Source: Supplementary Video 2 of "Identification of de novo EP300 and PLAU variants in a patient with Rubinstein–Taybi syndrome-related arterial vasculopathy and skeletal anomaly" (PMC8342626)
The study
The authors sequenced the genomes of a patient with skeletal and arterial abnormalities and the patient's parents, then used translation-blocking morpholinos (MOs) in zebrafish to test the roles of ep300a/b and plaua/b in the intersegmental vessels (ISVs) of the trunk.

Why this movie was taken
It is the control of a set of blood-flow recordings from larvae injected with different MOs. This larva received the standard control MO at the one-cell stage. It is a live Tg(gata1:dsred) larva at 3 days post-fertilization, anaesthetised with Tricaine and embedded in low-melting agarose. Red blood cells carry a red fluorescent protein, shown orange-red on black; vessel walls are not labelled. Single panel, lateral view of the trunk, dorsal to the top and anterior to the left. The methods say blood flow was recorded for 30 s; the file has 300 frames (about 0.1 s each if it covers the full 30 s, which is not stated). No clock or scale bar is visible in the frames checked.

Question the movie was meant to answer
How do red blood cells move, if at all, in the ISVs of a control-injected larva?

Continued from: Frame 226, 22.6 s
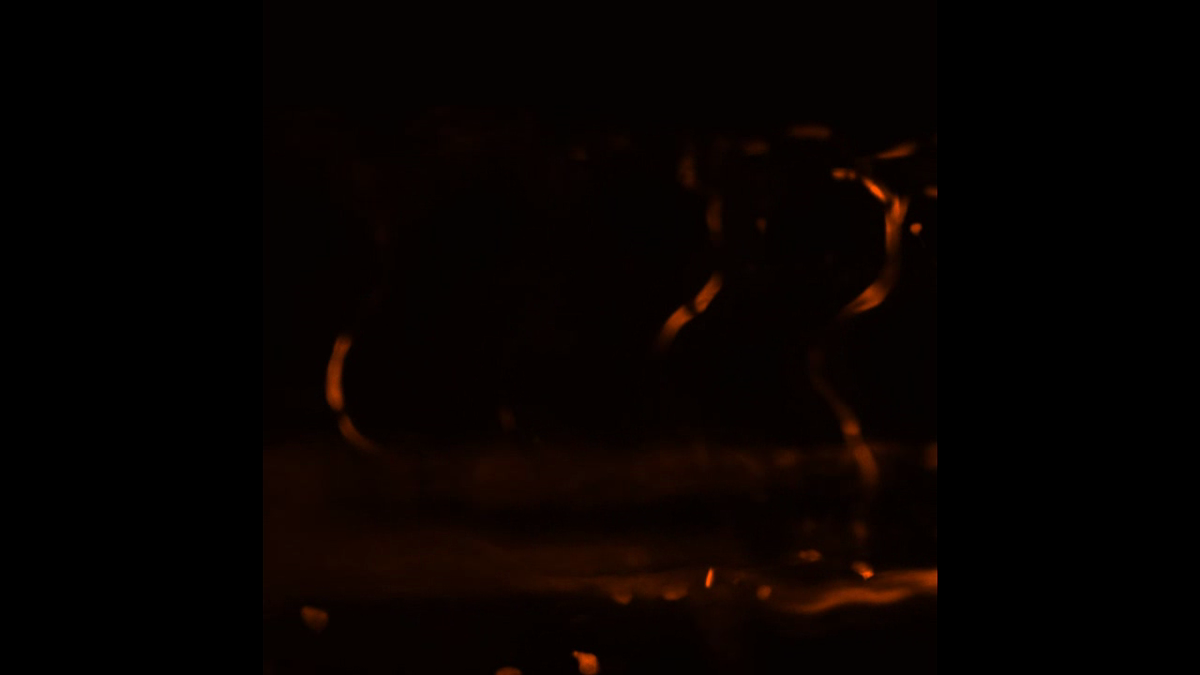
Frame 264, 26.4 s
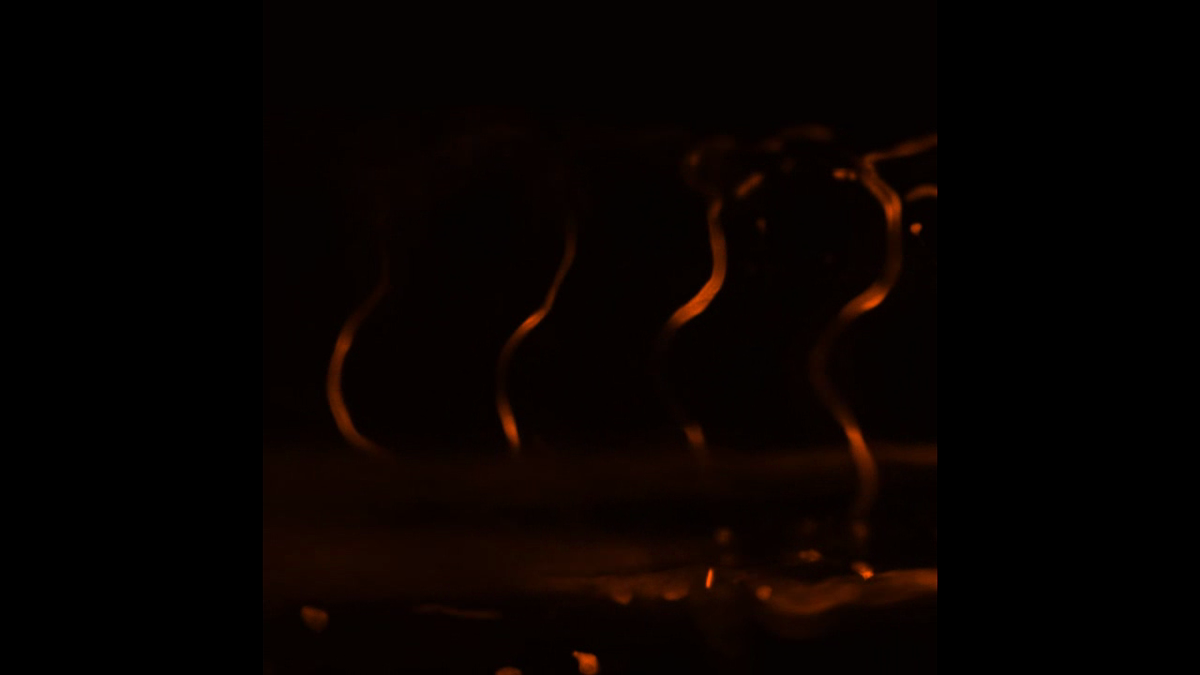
The second ISV refills from almost cell-free at 22.6 s: cells appear at its base at about 22.7 s and rise to its upper part by 22.9 s. The lumen stayed open and only the supply of cells from the aorta had lapsed. A similar gap passes through the third ISV, which holds almost no cells at 23.6–23.8 s, little more than one near its top at 23.9 s, and is filled again by 24.5 s. Its gap comes from the DLAV end. Uneven distribution of cells at branch points probably explains both.

The watershed between the third and fourth ISVs gains support. A cell or small cluster leaves the dip of the arch at about 24.1 s and creeps headward, slowly at first, nearing the third ISV's mouth by 26.4 s, the opposite way from the cell that left the same place earlier. The cluster in the fourth's dorsal arm has not moved, even as other cells stream past it, so it may be adherent or lodged in a side pocket. A faint spot between the third ISV's base and the vein fits venous drainage.

The pulse persists: cells in the second and third ISVs are distinct at 25.8 s and smeared at 26.4 s, when the aorta is again a smooth band. Streaks still pass intermittently below the vein.

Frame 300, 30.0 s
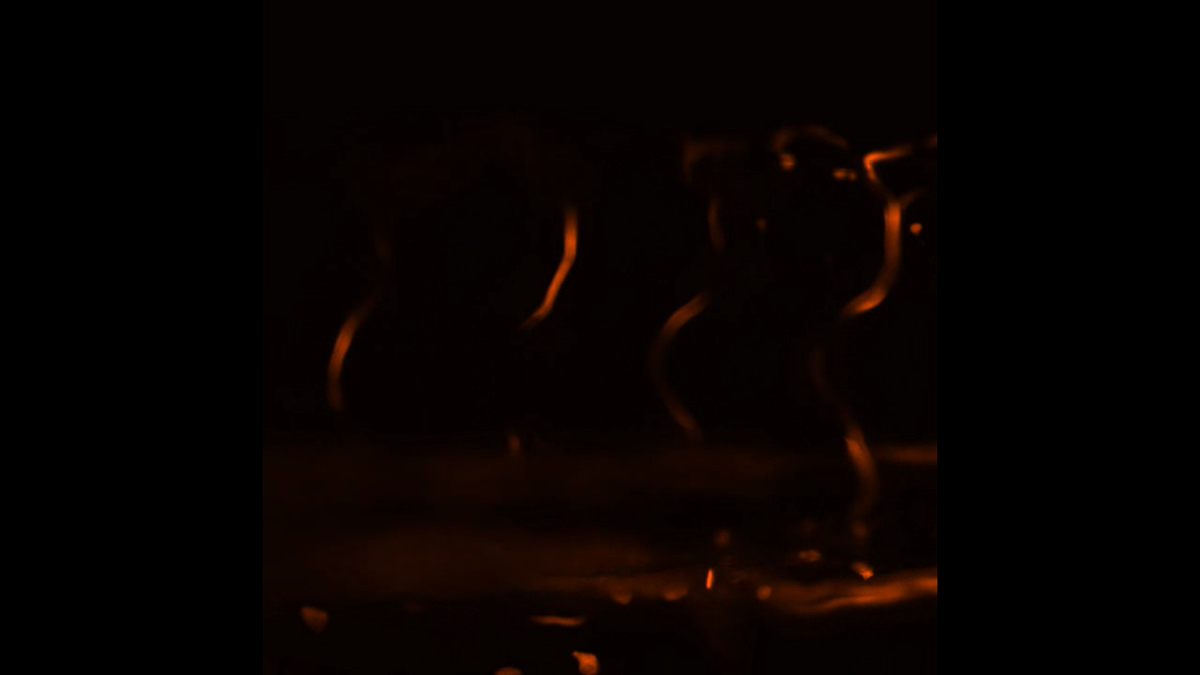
The third ISV keeps draining the DLAV. The small cluster that drifted headward reaches its mouth at 27.0 s and has left it by 27.3 s, when a bright slug of cells fills the upper ISV, so it was probably swept in. At 28.2 s cell signal runs faintly from the ISV's base past the aorta toward the vein, as expected of an intersegmental vein.

Cell supply stays uneven. The second ISV is nearly cell-free from about 26.9 to 27.6 s, then refills from its base at 27.7 s; by 28.2 s those cells have risen into its upper half, and another gap follows behind them. A plasma gap also opens in the upper third ISV at 29.4 s. The pulse continues, with short cell images in the ISVs and blobs in the aorta at 28.8 s. The cluster in the fourth ISV's dorsal arm remains fixed.

Over the recording, all four ISVs in this control larva stay open and perfused, with no sustained arrest. Cells rise in the second and descend in the first, third and fourth, so one artery and three veins are in view.

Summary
The heart drives DsRed-labelled primitive red cells through the aorta, ISVs and dorsal vessel (DLAV) of this 3-day-old larva. Cells rise in the second ISV and descend in the first, third and fourth throughout, so one intersegmental artery and three veins are in view. The second ISV's output appears to move tailward along the DLAV, where it is shared between the third and fourth ISVs. Flow is pulsatile: cells are short and distinct near 10.1, 16.9, 18.2 and 21.3 s but smear into streaks near 12.6 and 18.8 s. All four ISVs share a rhythm of about 0.44 s, or 136 beats per minute if the file spans 30 s.

At the fourth ISV, two dorsal streams converge (12.2 and 14.9 s) and cells continue past the aorta toward the posterior cardinal vein. Slow DLAV cells are probably swept into the third at 14.0 and 27.3 s. Cell supply fluctuates, as when the second ISV nearly empties at 22.6 s and refills from its base by 22.9 s, so plasma gaps pass without lasting blockage.

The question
In this control larva, red cells move continually and in pulses through all four ISVs, often in single file, with no sustained arrest. Each ISV keeps one direction throughout: dorsal in the second, ventral in the others. Cells cross the visible length of an ISV in roughly half a second to a second, fastest in the first, and move roughly two to four times faster in the fast phase of each beat than in the slow one. Absolute speed cannot be given without a scale bar, and times depend on the assumed 30 s. This is one larva, so it sets a baseline and cannot by itself show what ep300 or plau knockdown does.

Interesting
First, the quiet channel beneath the DLAV arch behaves as a watershed between two veins. Cells leave the arch near the channel's middle and creep tailward to the fourth ISV (2.6–4.6 and 16.6–19.2 s) or headward to the third (24.1–27.3 s), and both drifts occur together at 8–12 s. The movements are clear; that balanced pressure causes them is a moderately confident inference. High-speed tracking in larvae with labelled vessel walls would test it.

Second, ISVs lose and regain cells while neighbouring ISVs stay filled (second ISV, 22.4–22.9 s; third, 23.6–24.2 s). Gaps enter the second from the aorta and the third from the DLAV. Uneven cell partitioning at branch points could explain this; flux into single ISVs also varies greatly in time in other zebrafish larvae (PMC5747476). The fluctuation is clear but the cause is a guess; imaging a plasma tracer with red cells would show whether flow continues during gaps.

Third, some bodies near the vein never move, and a cluster in the fourth ISV's dorsal arm lingers from about 19.2 s while other cells pass. An earlier pair paused at nearly the same spot for about a second before leaving (3.3–4.6 s), so a narrow or sheltered place there may hold cells. The bodies near the vein may be adherent or extravascular blood cells, or autofluorescent. Their immobility is certain, their identity is not. A kdrl:GFP vessel reporter and DsRed-negative siblings would help separate these options.

